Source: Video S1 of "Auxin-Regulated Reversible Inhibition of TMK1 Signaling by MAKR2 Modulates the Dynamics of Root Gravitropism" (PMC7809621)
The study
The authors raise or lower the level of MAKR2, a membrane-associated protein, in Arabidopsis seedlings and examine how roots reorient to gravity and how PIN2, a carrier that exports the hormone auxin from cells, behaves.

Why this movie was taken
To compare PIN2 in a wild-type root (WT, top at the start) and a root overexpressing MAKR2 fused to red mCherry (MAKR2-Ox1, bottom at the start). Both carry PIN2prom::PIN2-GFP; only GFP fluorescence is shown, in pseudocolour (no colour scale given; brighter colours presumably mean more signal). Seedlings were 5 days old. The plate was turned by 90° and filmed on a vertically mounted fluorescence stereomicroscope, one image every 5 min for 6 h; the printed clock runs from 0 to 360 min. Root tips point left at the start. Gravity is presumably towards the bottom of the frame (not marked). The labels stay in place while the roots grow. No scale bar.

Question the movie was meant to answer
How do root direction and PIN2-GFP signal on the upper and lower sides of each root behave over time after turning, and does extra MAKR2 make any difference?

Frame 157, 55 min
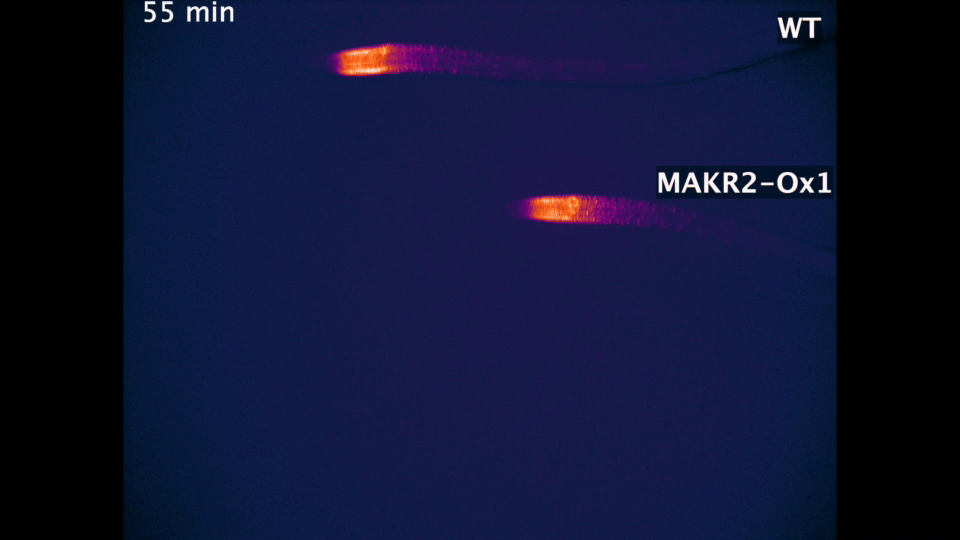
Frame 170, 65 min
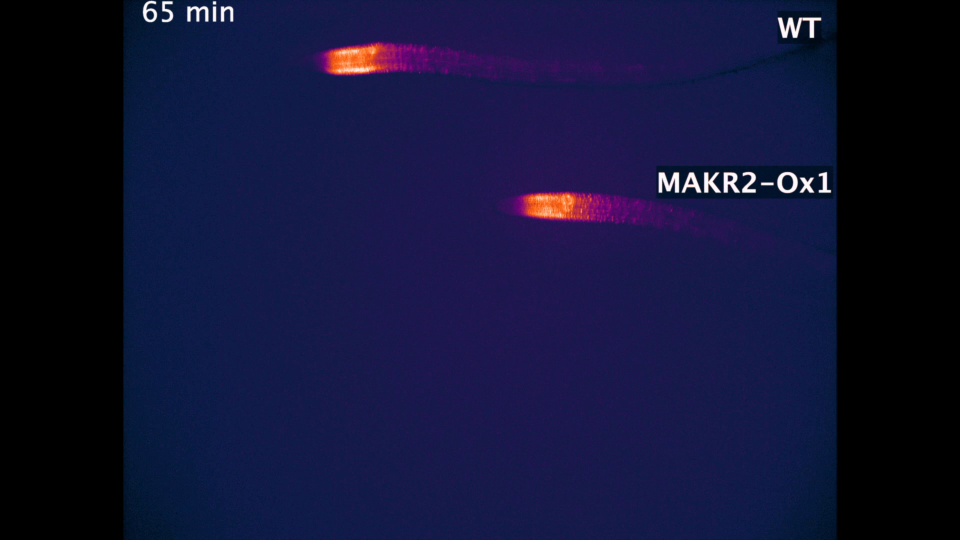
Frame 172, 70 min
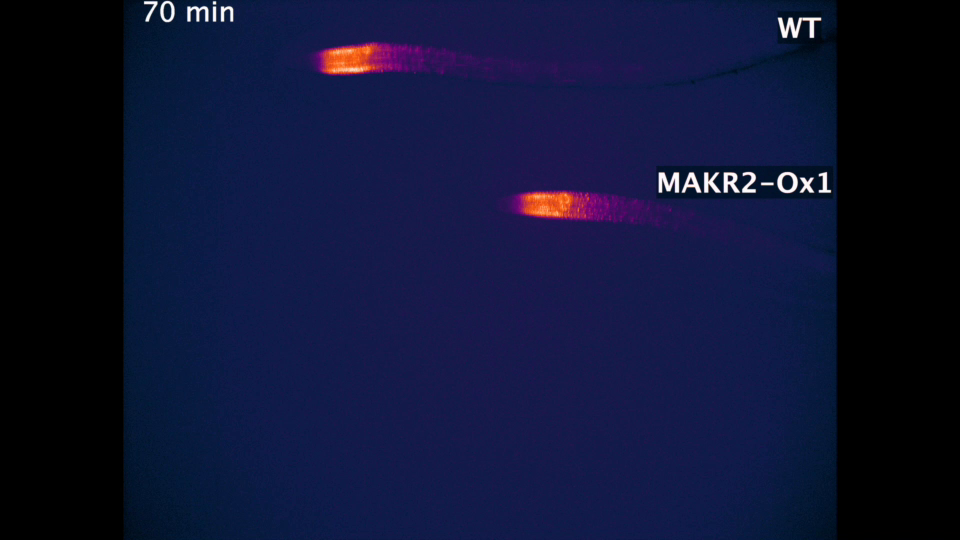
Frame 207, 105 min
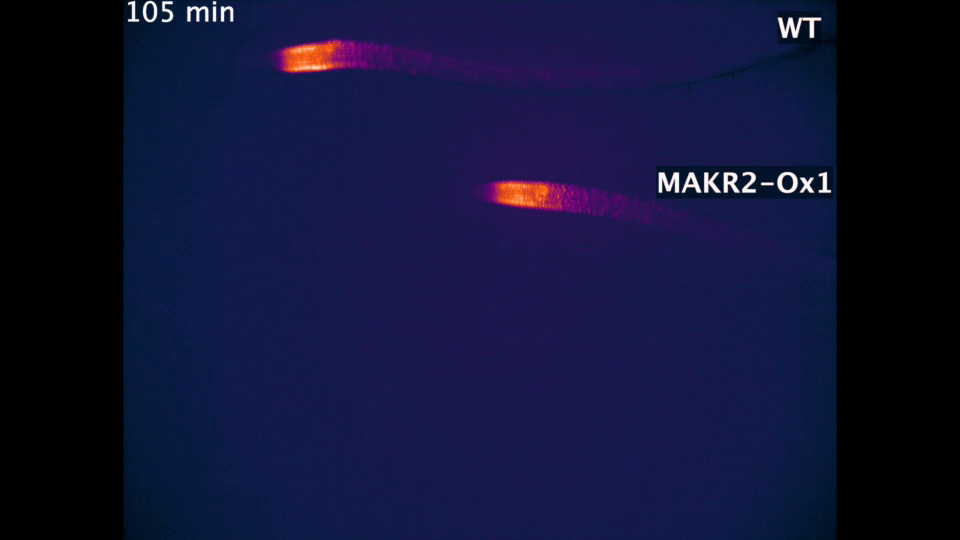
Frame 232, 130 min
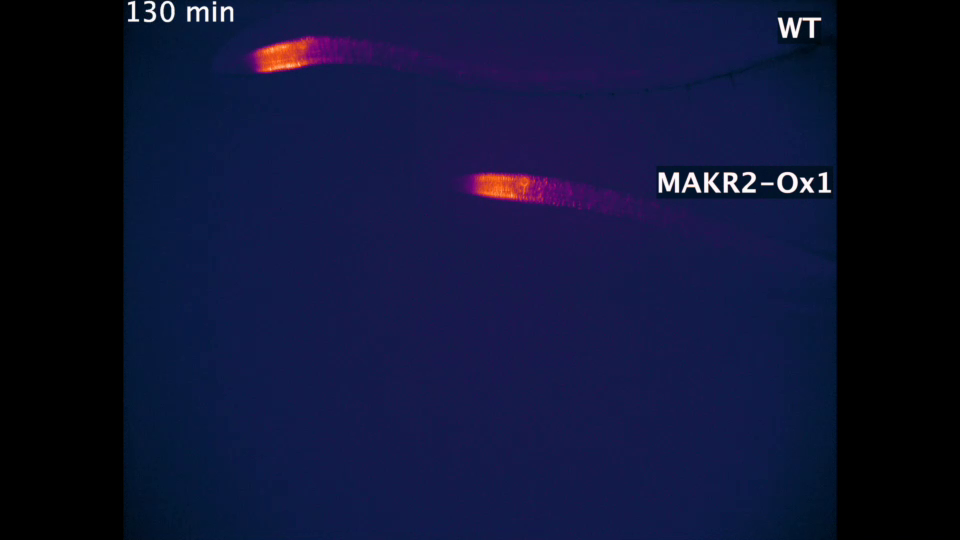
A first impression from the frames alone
PIN2 asymmetry behaves like a time-limited pulse that ends at very different tip angles in the two roots. In the frames, wild type gains a lower PIN2-GFP bias from about 55 min and loses it near 200 min, with its meristem roughly 35° below horizontal. MAKR2-Ox1 gains a weaker bias at about 180 min and loses most of it by about 315 min, with its meristem still slightly above horizontal. Established models tie loss of auxin asymmetry to the tip reaching a critical angle. That could explain wild type but not MAKR2-Ox1, which stayed fully stimulated. I infer that the PIN2 bias may be an adapting pulse of roughly two hours set by its own kinetics, which extra MAKR2 starts later and makes smaller. The differences are about 10–15% of display brightness, from one root each, and axial roll or loss of an outer cell could distort them.

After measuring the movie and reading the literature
PIN2 bias fades in both roots, cause unclear
After turning, a small temporary lower-side excess of the auxin carrier PIN2 appears and fades in one normal root and in one root with extra MAKR2 that never turned downward, but a shed surface cell, uneven tissue and possible rotation of the roots prevent deciding whether a timer, the root's angle or geometry ends it.

The tests that would settle this finding, holding the tip at a fixed angle and following several MAKR2-Ox1 roots for six hours with roll tracked, cannot be done on these files. What follows is about two WT roots, one MAKR2-Ox1 root and one amiMAKR2.1 root.

When a root is laid on its side, PIN2, which carries auxin out of cells, is retained longer on the lower flank, and this bias later fades. The first reader proposed that the fading is timed by PIN2 itself, because the MAKR2-Ox1 root lost its bias without turning down.

I converted the pseudocolour to a monotonic index, straightened each root and compared its flanks. Both roots of Video S1 show a smooth transient lower bias. WT peaks at about 10% at 70 min and reaches zero at 195 min, about 33 degrees below horizontal, then reverses. MAKR2-Ox1 peaks at about 14% at 175 min and is near zero by 320 min, never below horizontal. The observation therefore stands in outline, but the overexpressor starts earlier than stated, is not clearly weaker and lasts longer. A shared two-hour pulse is not supported.

Several measurements weaken the biological reading. In MAKR2-Ox1 the largest swing lies beside a detaching ring-shaped cell; without those rows the bias is about 8%, and the most distal part hardly shows it. The elongation zone gives no support. In the Video S2 WT, bright and dark bands sweep across the root and the apparent bias follows them. A flexible roll model reproduces the WT curve of Video S1 too, though it has enough freedom to absorb a true pulse; it explains MAKR2-Ox1 less well and leaves most of its rise and fall. The amiMAKR2.1 root, which bends fastest, shows no bias by my measure, although the paper plots one for this genotype. Auxin output in MAKR2-Ox1 is not significantly asymmetric at 5 h.

The paper plots the WT rise and fall. It calls the difference abolished in MAKR2-Ox1, yet its graphs show modest late separation in three of three roots and stop at 240 min, before the fading seen here. A transient PIN2 gradient that vanishes before bending ends is already published.

What is left as new is narrow: one root in which a lower bias faded while the tip stayed at or above horizontal. That would argue against tip angle as the only off-switch. A timer, weak signalling and tissue geometry all fit, and I cannot choose between them from this movie.

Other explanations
1. Geometry only (roll, shed root-cap cells, uneven patches): about 35%. For: in the Video S2 WT, bands sweep from lower to upper edge at about 0.5 degree/min; a constant roll explains 58% of the pattern (null 95th percentile 12%). A constant roll also beats its null in Ox (0.43 against 0.22) and WT of S1 (0.60 against 0.21), and the flexible fit gives about 100 degrees of turn in both. Against, in Ox: short-lag estimates are mostly near zero (-0.15 to +0.07 degree/min, one interval -0.75 with weak correlation), the ring cell stays in the upper third, and the flexible roll fit is close to its null (0.48 against 0.36, only 6 shuffles). The roll fits have about 40 free bins, so they can absorb a true pulse.
2. Adapting pulse with its own clock, not set by tip angle: about 10%. For: 1 of 1 Ox1 root loses its bias at -12 to -3 degrees. Against: widths differ; no fixed-angle test; WT falls while the tip turns.
3. Critical tip angle as the only off-switch: not supported (zero at 33 and 65 degrees, and near -10 in Ox), but two of the three cases are contaminated; WT in S1 fits it. About 5% as the sole rule.
4. Display, bleaching, illumination: Ox index halves over 6 h; a ratio cancels uniform loss. Cross-root background difference is below 5 units in Ox against flank differences of about 30; in WT of S1 it reaches 17 and may make part of the late reversal.

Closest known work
Nearest, PMC6892858 (opened): in gravistimulated WT-like roots a lower-side PIN2-VENUS gradient is visible at 90 and 150 min and disappears after longer stimulation; says the gradient vanishes before bending is complete. Same: transient PIN2 bias. Left as new: only its fading in one MAKR2-Ox1 root whose tip never went below horizontal.
PMC7809621 (source, opened): plots WT pulse and late Ox1 separation to 240 min.
PMC5498147 (opened): DII-VENUS ratio plateaus about 80 min after turning; auxin reporter, not PIN2.
PMC7601833 (opened): review; PIN2 retention rises with auxin; cites the tipping-point paper (Band 2012), which I could not open.
PMC6618169 (abstract only): hypocotyl PIN3 and auxin feedback ending bending. Search on axial rotation found no paper on roll distorting PIN2 flank measurements.

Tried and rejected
Exact GFP recovery: no colour scale, so only a monotonic index. Gamma changes: no effect. Saturation: at most 0.1% (WT) and 0% (Ox) of meristem samples in S1, 5-8% in S2, so the amiMAKR2.1 null could be slightly compressed. Elongation-zone bias as independent support: failed; no consistent lower bias in Ox, and negative in WT, S2 WT and amiMAKR2.1. Ring cell rolling over the upper edge: rejected, it moves shootward and fades. Fixed two-hour duration: rejected. Roll-model separation: inconclusive, the model reproduces the S1 WT bias (0.95) and S2 WT (0.91), Ox less (0.63); my earlier statement that Ox has near-zero roll is weakened by the constant-roll fit.

